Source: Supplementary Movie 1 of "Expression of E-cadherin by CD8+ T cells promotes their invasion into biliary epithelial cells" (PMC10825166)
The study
The authors examine how human CD8+ T cells interact with biliary epithelial cells (BEC, the cells lining the bile ducts of the liver), in connection with the autoimmune liver disease primary biliary cholangitis. They use patient liver tissue and co-cultures of primary human cells.

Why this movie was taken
It is a live view of the co-culture. CD8+ T cells from peripheral blood were activated with anti-CD3/CD28 for 48 h, then added to BEC isolated from human liver. BEC are loaded with CellTracker Green (shown yellow) and T cells with CellTracker Red (shown cyan); both dyes label living cells. Phase gradient transmitted light is grey. Four panels show the same field: BEC (top left), T cells (top right), phase gradient (bottom left), merge (bottom right). Widefield or confocal is not stated. Imaging began 1 h after the start of co-culture, one image every 4 min for 3 h; the printed clock runs from 0 to 180 min. No scale bar is visible. White and yellow arrows were added by the authors to point out cells of interest.

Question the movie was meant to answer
How do T cells and BEC behave towards each other over time, and what becomes of each?

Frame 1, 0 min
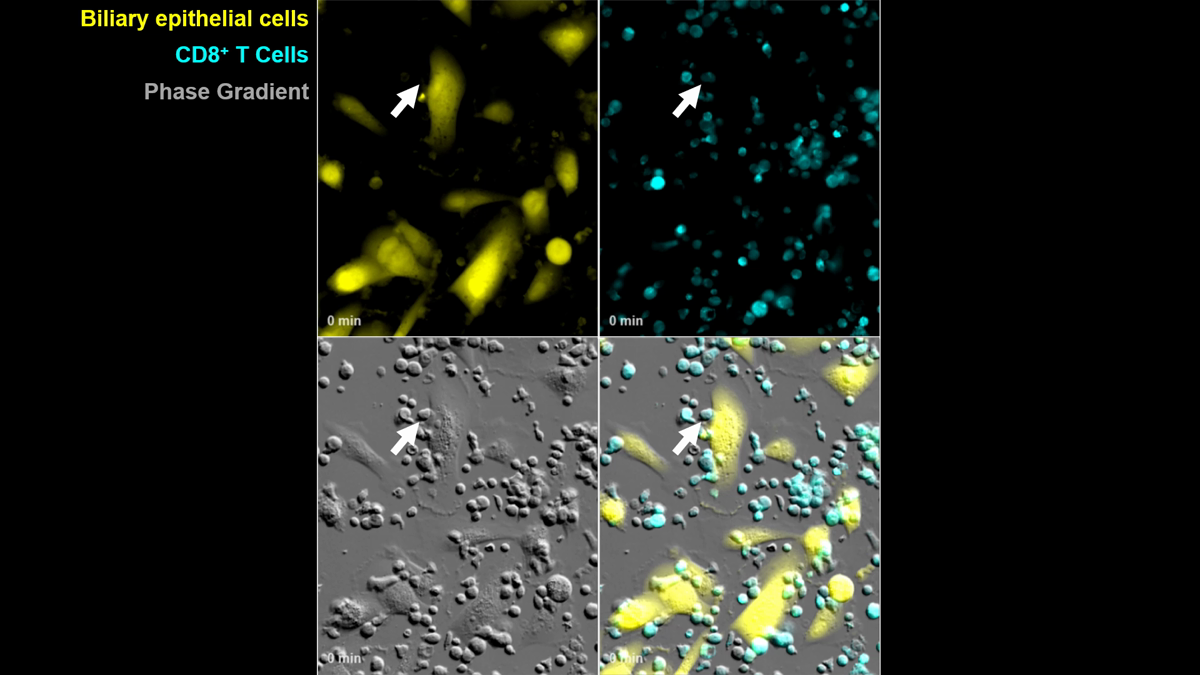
Two living human cell types meet here. Biliary epithelial cells (BEC) normally form the sealed lining of the bile ducts; in culture they spread on the dish as large adherent cells. CD8+ T cells search other cells' surfaces for peptide on HLA class I. Anti-CD3/CD28 has already activated these T cells, which in other work raises their adhesiveness, motility and killing capacity, so some may engage BEC without recognising a specific antigen. The co-culture asks whether contacts are brief or lasting, and which partner survives.

After an hour together, most BEC are still spread and hold CellTracker Green throughout their cytoplasm, so their membranes are probably intact. They form a sparse culture rather than a closed epithelium. One BEC is bright and spherical, so it has lost its spread shape; dying, detaching or dividing could each explain that.

The much smaller T cells already sit against and over many BEC, while others cluster with one another, as activated T cells often do. Some are elongated, suggesting crawling. At the arrow, T cells abut the flank of a long BEC, beside a small body rich in BEC dye, perhaps a shed fragment. A single frame cannot separate adhesion from chance settling, or show whether any T cell lies inside a BEC.

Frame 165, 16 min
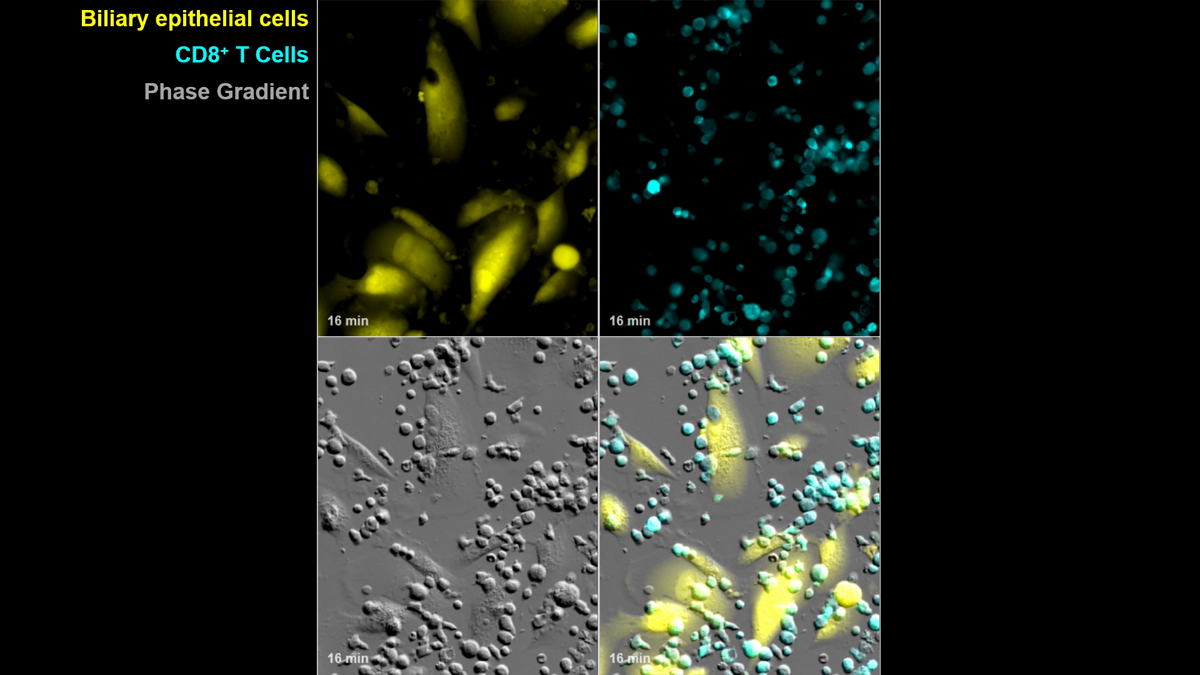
A T cell has probably pushed into, or been engulfed by, the long BEC that was arrowed. The host's flank is first notched at 12 min, where the arrowed T cell was pressed at the start; by 16 min a sharply rounded gap in CellTracker Green has opened there, and a body carrying CellTracker Red fills it. This is therefore a T cell displacing host cytoplasm, not an empty vacuole. Other T cells lie across BEC without dimming the dye beneath them, so simple overlap does not explain the gap. The T cell could sit in a deep membrane pocket, in a sealed vacuole, or wedged beneath the BEC. In other work, human hepatocytes enclose live CD4+ T cells by an actin-dependent process [PMC7057271]. The host BEC stays spread and retains its dye, so it shows no sign of lysis.

Other BEC have changed outline and some have spread further, so their cytoskeletons are active. T cells have rearranged around them, yet many remain in contact. The spherical BEC is still round and still undiagnosed.

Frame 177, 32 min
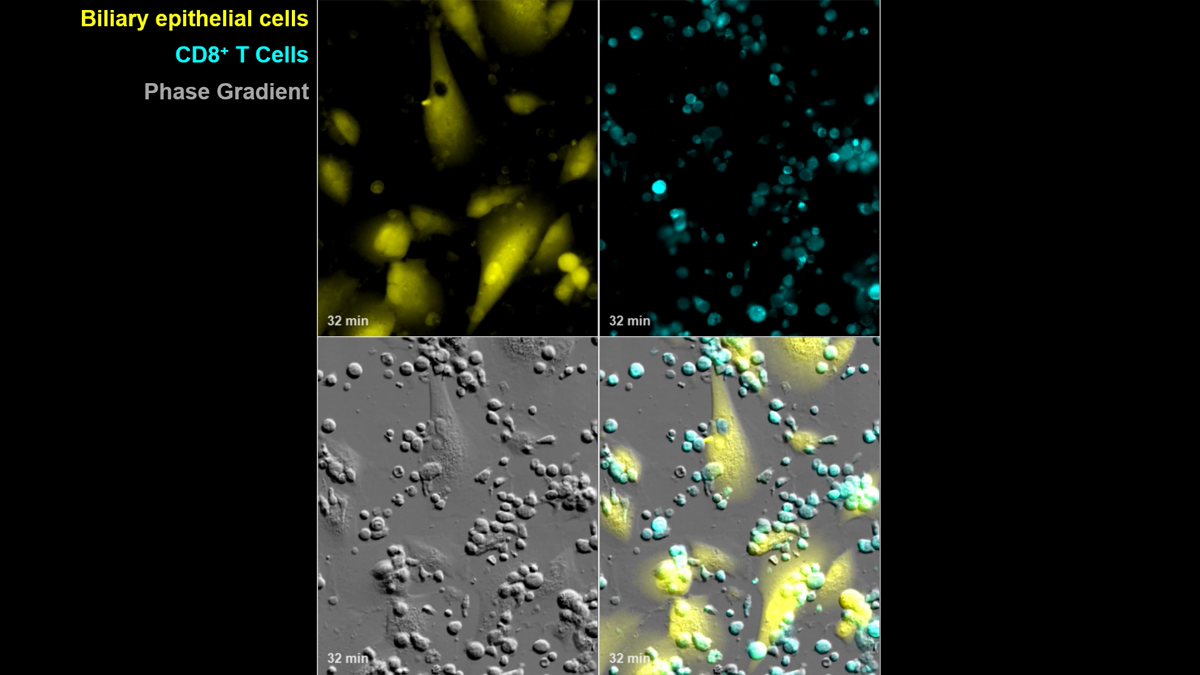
The long BEC has very probably enclosed the T cell. The gap in its CellTracker Green moves inward from the flank and, from 24 min, is ringed by dyed cytoplasm. The T-cell dye sits inside it, while host dye there falls close to background, so the T cell takes up most of the cytoplasm's depth. Another, larger T cell lies across the same flank at 20–28 min and leaves the host's dye largely undimmed, so lying on top does not make such a gap; a T cell tucked beneath still could. Both partners keep their dye. The host narrows to a tail at one end, so its cytoskeleton remains active.

The spherical BEC becomes lobed within 4 min and is two similar round bodies by 24 min. Taken as spheres, the two hold about nine-tenths of the original volume at 28 min, which suits cytokinesis with brief blebbing better than apoptotic fragmentation. The smaller body beside them is a neighbouring BEC drawing in; respreading of the pair would confirm division.

Between 24 and 28 min, a spindle-shaped BEC and a broadly spread one drew in and became compact, with T cells clustered on them. Contraction or loss of adhesion probably drove this; whether T cells caused it is unproven.

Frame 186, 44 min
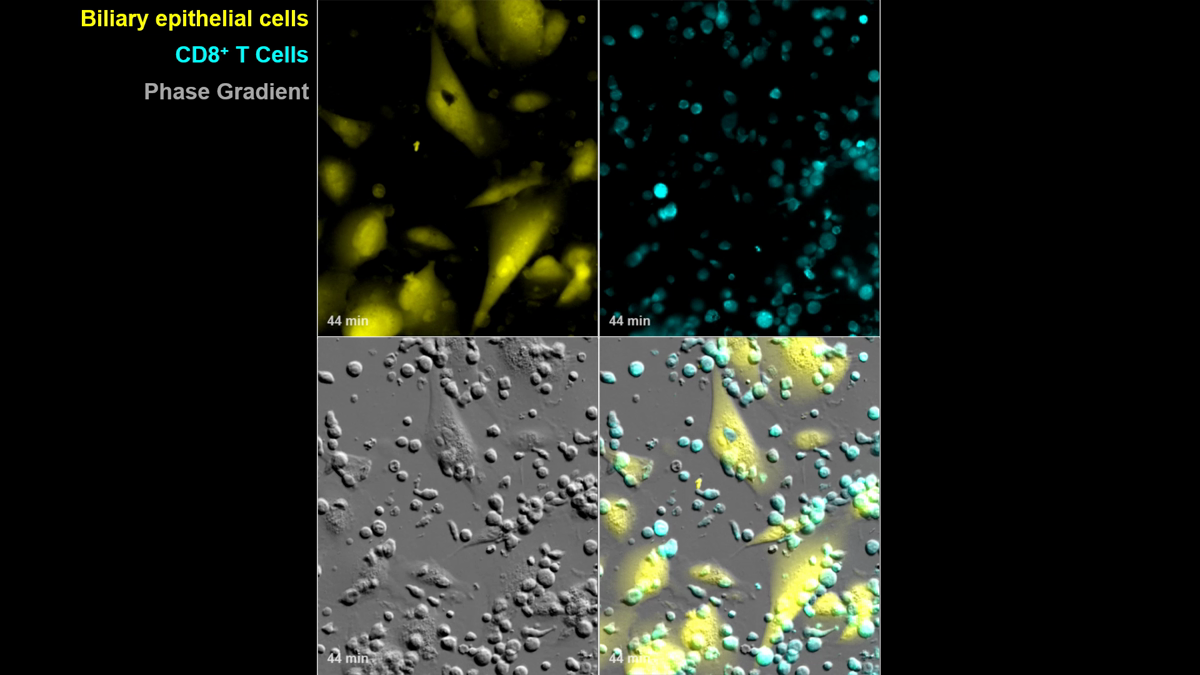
The BEC are proving resilient. The spindle-shaped and broadly spread cells that had drawn in both lengthen again by 40–44 min, with T cells still attached, so the earlier retraction was reversible rather than a committed death step. Renewed adhesion and actin-driven protrusion probably explain this.

In the long BEC, the T-cell-sized body stays within its gap, but the gap turns from round to angular between 36 and 44 min. A living T cell changing shape, or host cytoskeleton squeezing the compartment, could do this; a fluid-filled vacuole would be expected to stay rounder. Complete enclosure remains unproven, and neither partner visibly lyses. The dye-rich fragment has left the host's flank and lies free near T cells, consistent with shed BEC material, while the host itself remains spread.

The paired round BEC bodies flatten into irregular shapes by 44 min. This favours division with respreading over apoptosis, though a neighbouring BEC now crowds them and makes the daughters hard to tell apart.

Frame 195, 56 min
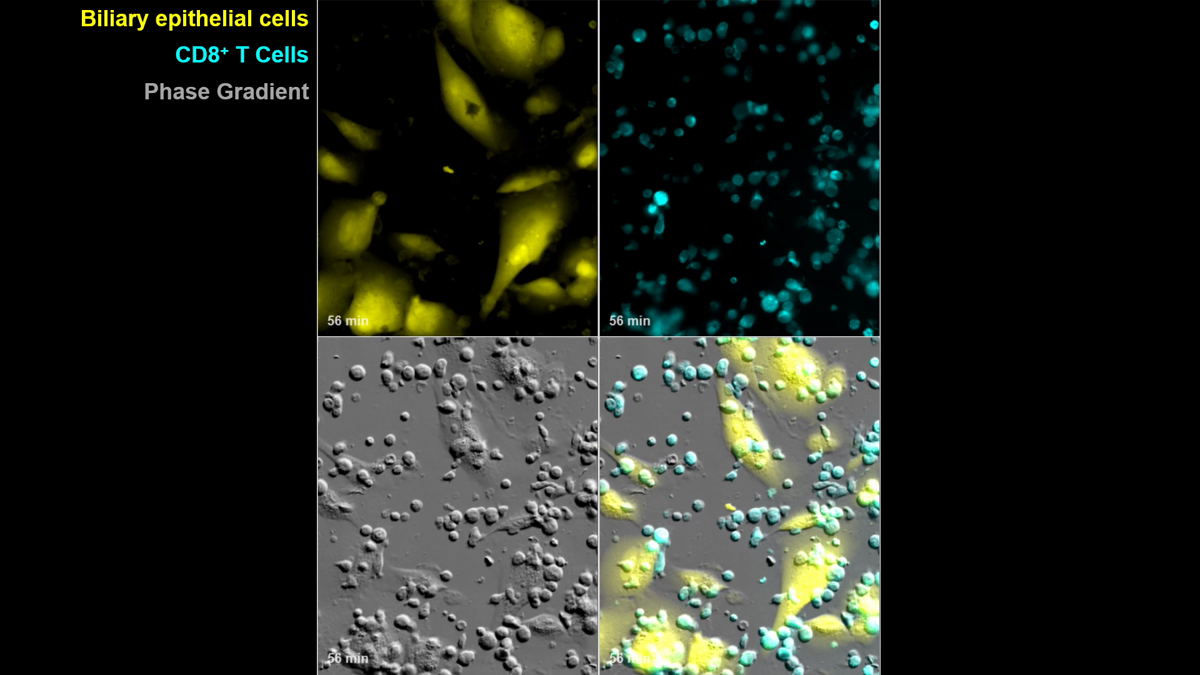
The long BEC still holds its presumed T cell after more than half an hour, so this is a lasting association rather than a passing contact. The gap in CellTracker Green travels with the host's body as that cell shifts, and its outline becomes rounder at 48 min, then angular and irregular by 56 min. A live T cell flexing, or host cytoskeleton pressing on the compartment, would fit. T cells now crawl over the gap, making its contents harder to identify, and enclosure versus a position beneath the host is still unresolved. Both cells look intact.

T cells remain highly motile. At 48 min one is stretched out with its thin end touching the BEC-dye-rich fragment, which has moved with it; by 52 min they are apart and the fragment barely drifts. The T cell probably towed it by its trailing uropod.

The spindle-shaped BEC draws in one end, leaving a thin probable retraction fibre, yet stays spread. Contact with many T cells has still not produced visible BEC lysis.

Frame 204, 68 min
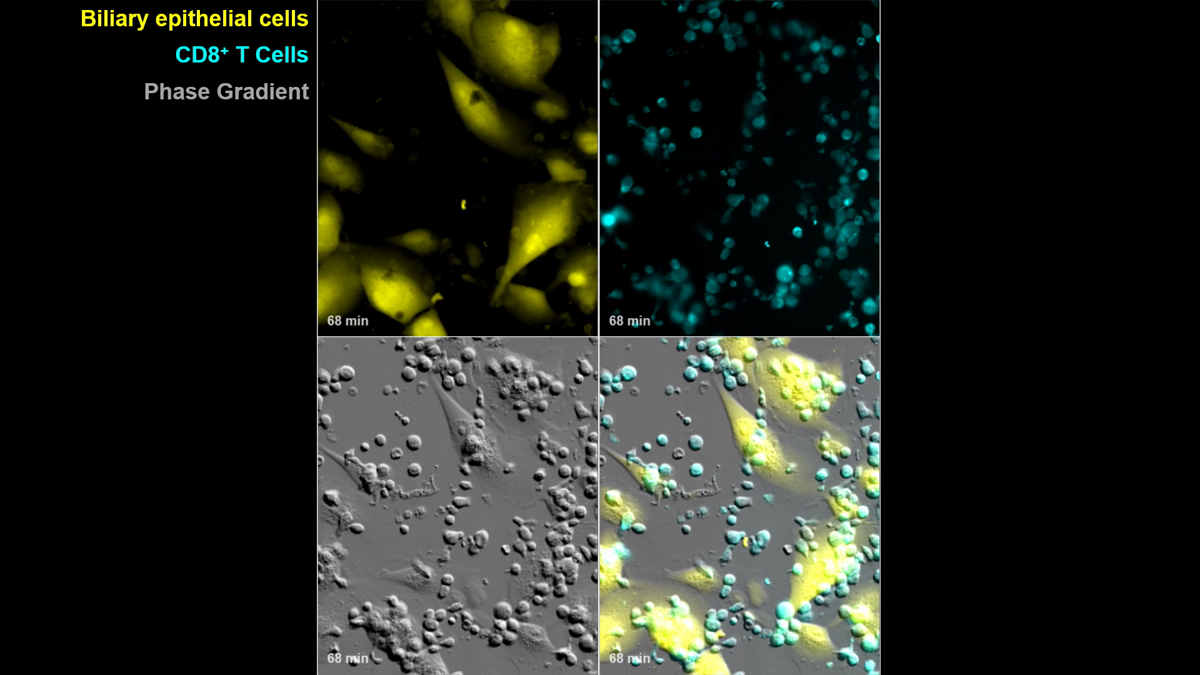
The long BEC's presumed T cell is still there after about an hour, and it now moves independently within its host. The gap in CellTracker Green shifts toward the host's flank and then toward its tapered end, and its outline goes from angular to oval to notched. That mobility favours a living, crawling T cell over a passive vacuole, but it would also suit a T cell migrating beneath the host.

A second BEC, crowded with T cells, may be starting the same process. A small round gap appears near its edge by 60 min, and a fainter, irregular one joins it by 64 min. Both persist, but small vacuoles or indentation by the T cells piled above remain possible.

The spindle-shaped BEC keeps shortening into a compact triangle, and another BEC withdraws a knob-tipped extension by 60 min, probably through actomyosin contraction. Both keep their dye, so neither shows lysis. The free BEC fragment drifts steadily beside T cells, which are probably carrying it.

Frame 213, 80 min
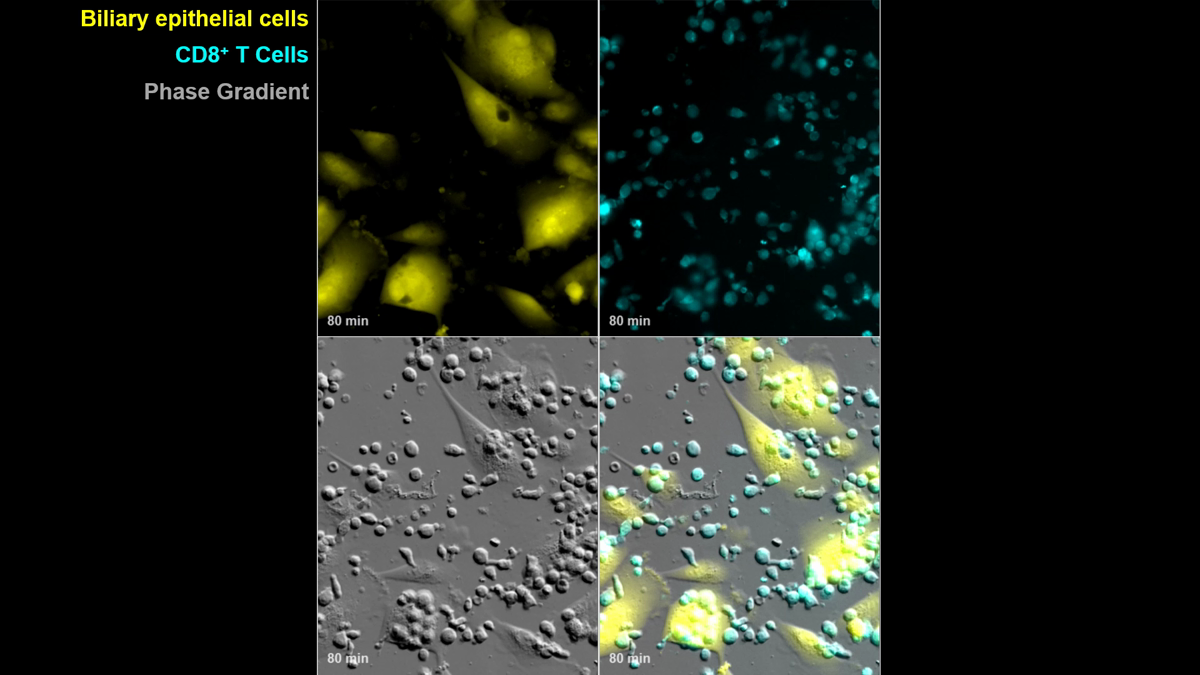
The long BEC still holds its presumed T cell, and the occupant now looks actively motile. The gap in CellTracker Green is angular, puts out a side lobe by 76 min, then becomes smooth and oval by 80 min as it shifts toward the host's broader end. This extend-and-retract behaviour suits a living T cell, but still doesn't exclude one crawling beneath the host.

The T-cell-crowded second BEC changes from two gaps to one obvious gap, near its edge, with only a faint second one at 80 min. The gaps may have merged, or one may have been a transient indentation, so its case for entry remains weaker.

A large BEC pulls its long tail in within 4 min, then grows a short point by 80 min. Rapid rear detachment under actomyosin tension is likely; its retained dye argues against lysis. The tail's former neighbour lengthens meanwhile.

The free BEC fragment rounds up by 76 min at the trailing tip of a T cell. At 80 min a much dimmer remnant is still at a T cell's tip, so T cells probably do drag this BEC material; leakage, break-up or focus could explain the dimming.

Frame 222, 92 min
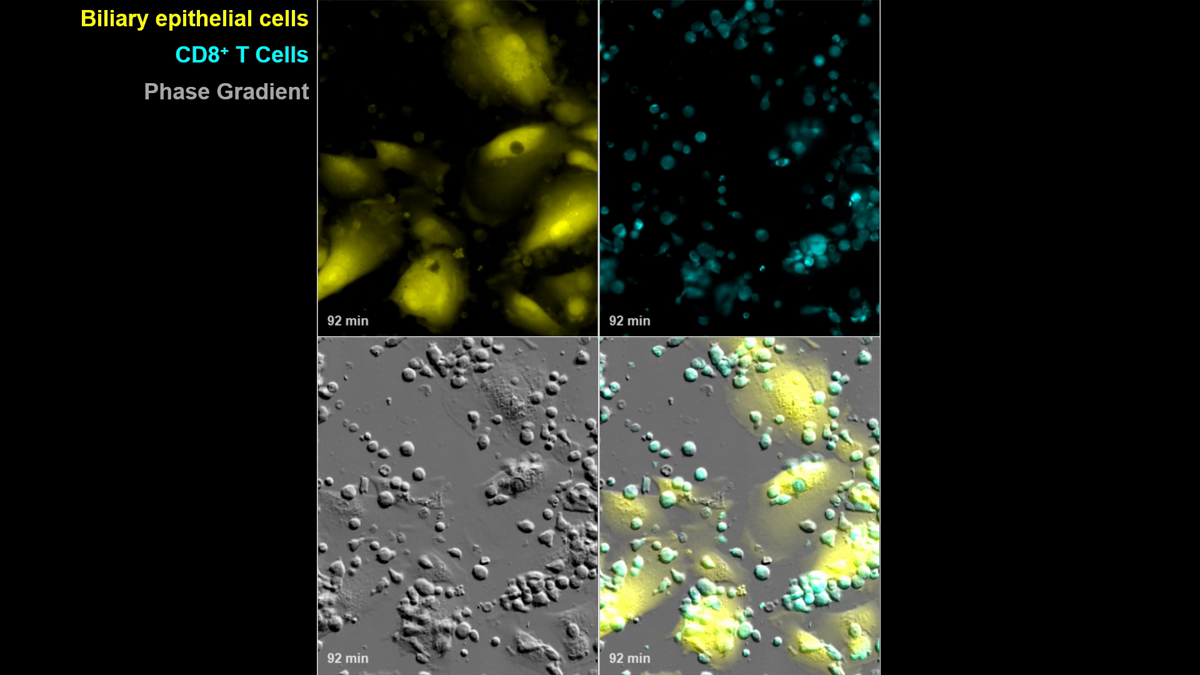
The long BEC has repolarised while keeping its presumed T cell, so carrying it does not stop the host from moving. By 84 min the host has let go of its long tail and its body has rounded up. By 88 min it has thrown out a thin sheet in a new direction: transmitted light already shows a broad curved edge over open dish, well beyond the visible dye. By 92 min the dim lamella is plain in CellTracker Green too, partly because the display was brightened then, so most of the spreading probably came before 88 min. Actomyosin contraction followed by actin-driven spreading probably explains this. The gap goes from notched to oval to sharply round, with a rimmed, T-cell-sized body in it. It stays with the thick cell body throughout, which favours enclosure over chance crawling beneath.

The second BEC's case for entry improves: two gaps lie in it at 84 min, become irregular, then give one angular gap by 92 min, and a body rich in T-cell dye coincides with it. A mobile occupant fits, though crawling beneath remains possible. This BEC also frees its tail, and both hosts still hold dye, without visible lysis.

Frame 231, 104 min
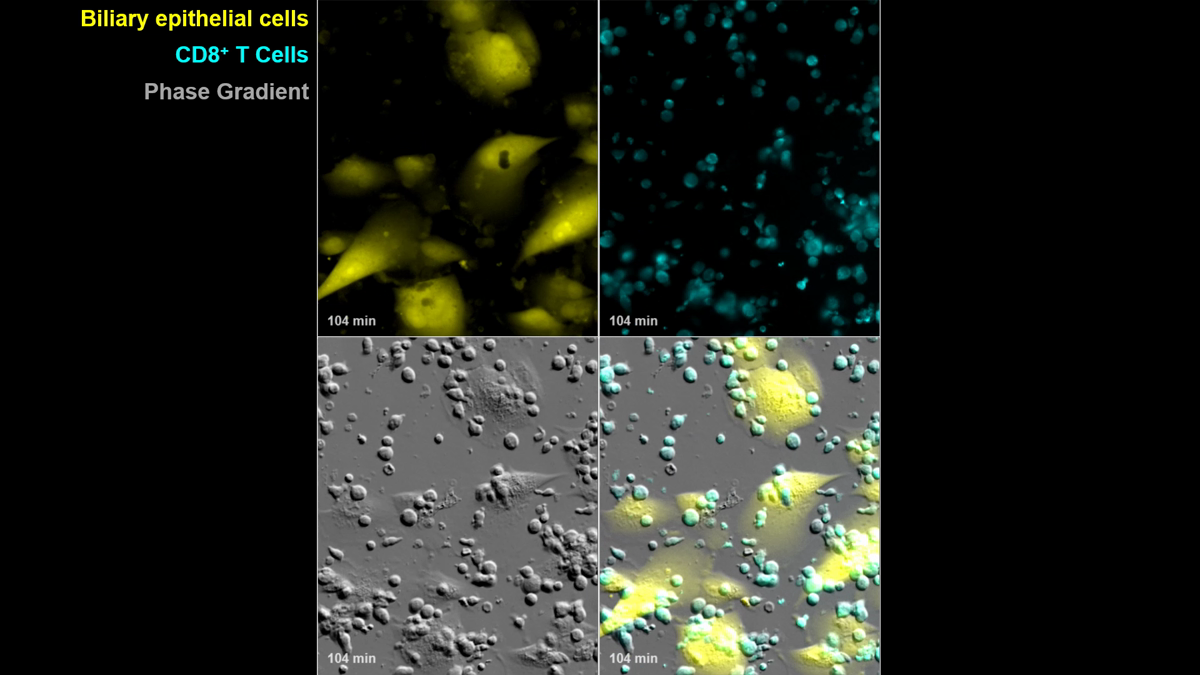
The long BEC still confines its presumed T cell, which is now changing shape inside it. The CellTracker Green gap stays round until 96 min, is elongated and pinched at 100 min, and by 104 min is nearly twice as long as wide, when a matching slender body carries T-cell dye. A living T cell elongating is the simplest reading, though a second T cell joining the first could also give a two-lobed gap. It still does not exclude crawling beneath the host. The host meanwhile draws out a pointed process, opposite the occupant, while keeping its broad lamella, so its protrusive machinery still works.

The second BEC probably keeps an occupant too. Its gap lies at the cell edge at 96–100 min and a shallower one is central at 104 min, and each coincides with a body rich in T-cell dye. The shallow gap at 104 min suggests that less cytoplasm is displaced or that the body lies at another depth, and whether it is one T cell or several is unclear.

The dense T-cell cluster at the tip of a neighbouring BEC loosens by 96 min and largely disperses by 100 min. That BEC stays spread and dye-filled, so crowding alone has not produced visible lysis.

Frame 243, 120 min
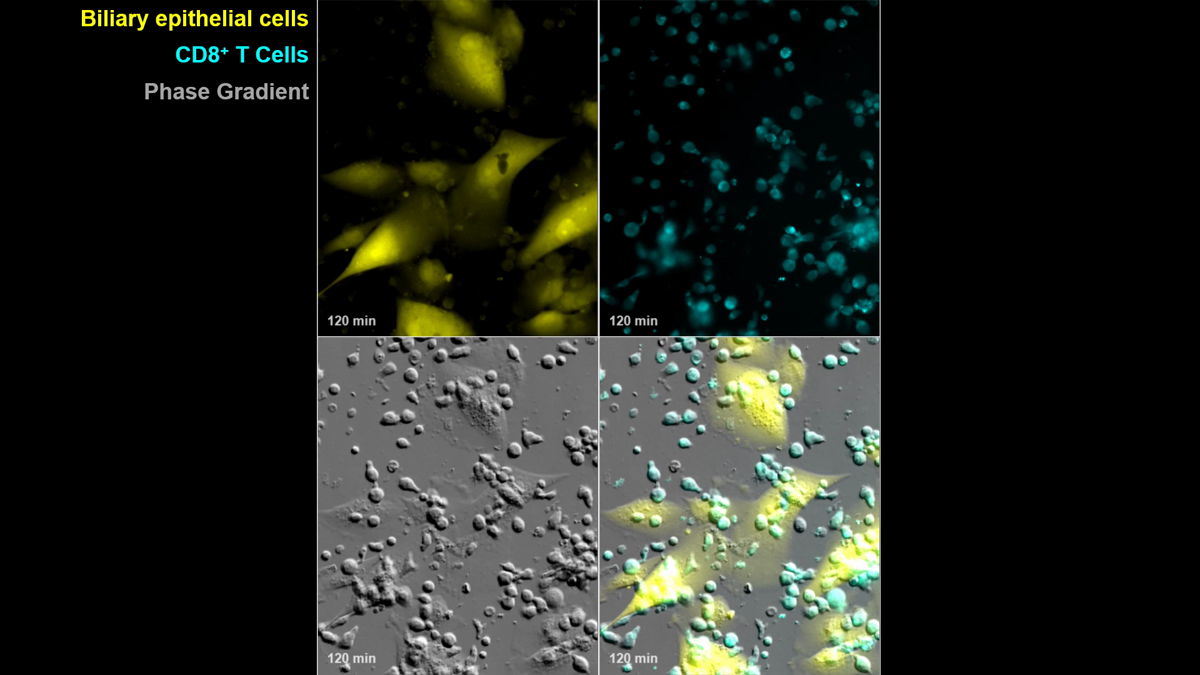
The long BEC still holds its presumed T cell, which keeps changing shape after well over an hour and a half. The CellTracker Green gap stays elongated through 108 min, rounds up by 116 min around a compact body carrying T-cell dye, then turns angular with a side projection by 120 min. Rounding to a single body weakens the two-T-cell idea and favours one flexible, probably living cell; crawling beneath the host remains possible.

A different BEC from the one that pulled its tail in at 72 min has itself become large and tailed. It and the host advance thin lamellae toward each other, and by 116–120 min these meet or overlap. Actin-driven spreading probably does this, perhaps restoring epithelial contact, though no junction can be seen. The large upper BEC also spreads into a point, while a small elongated BEC compacts by 112 min but keeps dye.

The second BEC shows two clear gaps at 108 min, and a gap filled with T-cell dye persists through 116 min, so it very probably holds or overlies a T cell. None shows in its visible part at 120 min, but the cell is moving out of the field, so its fate is unresolved.

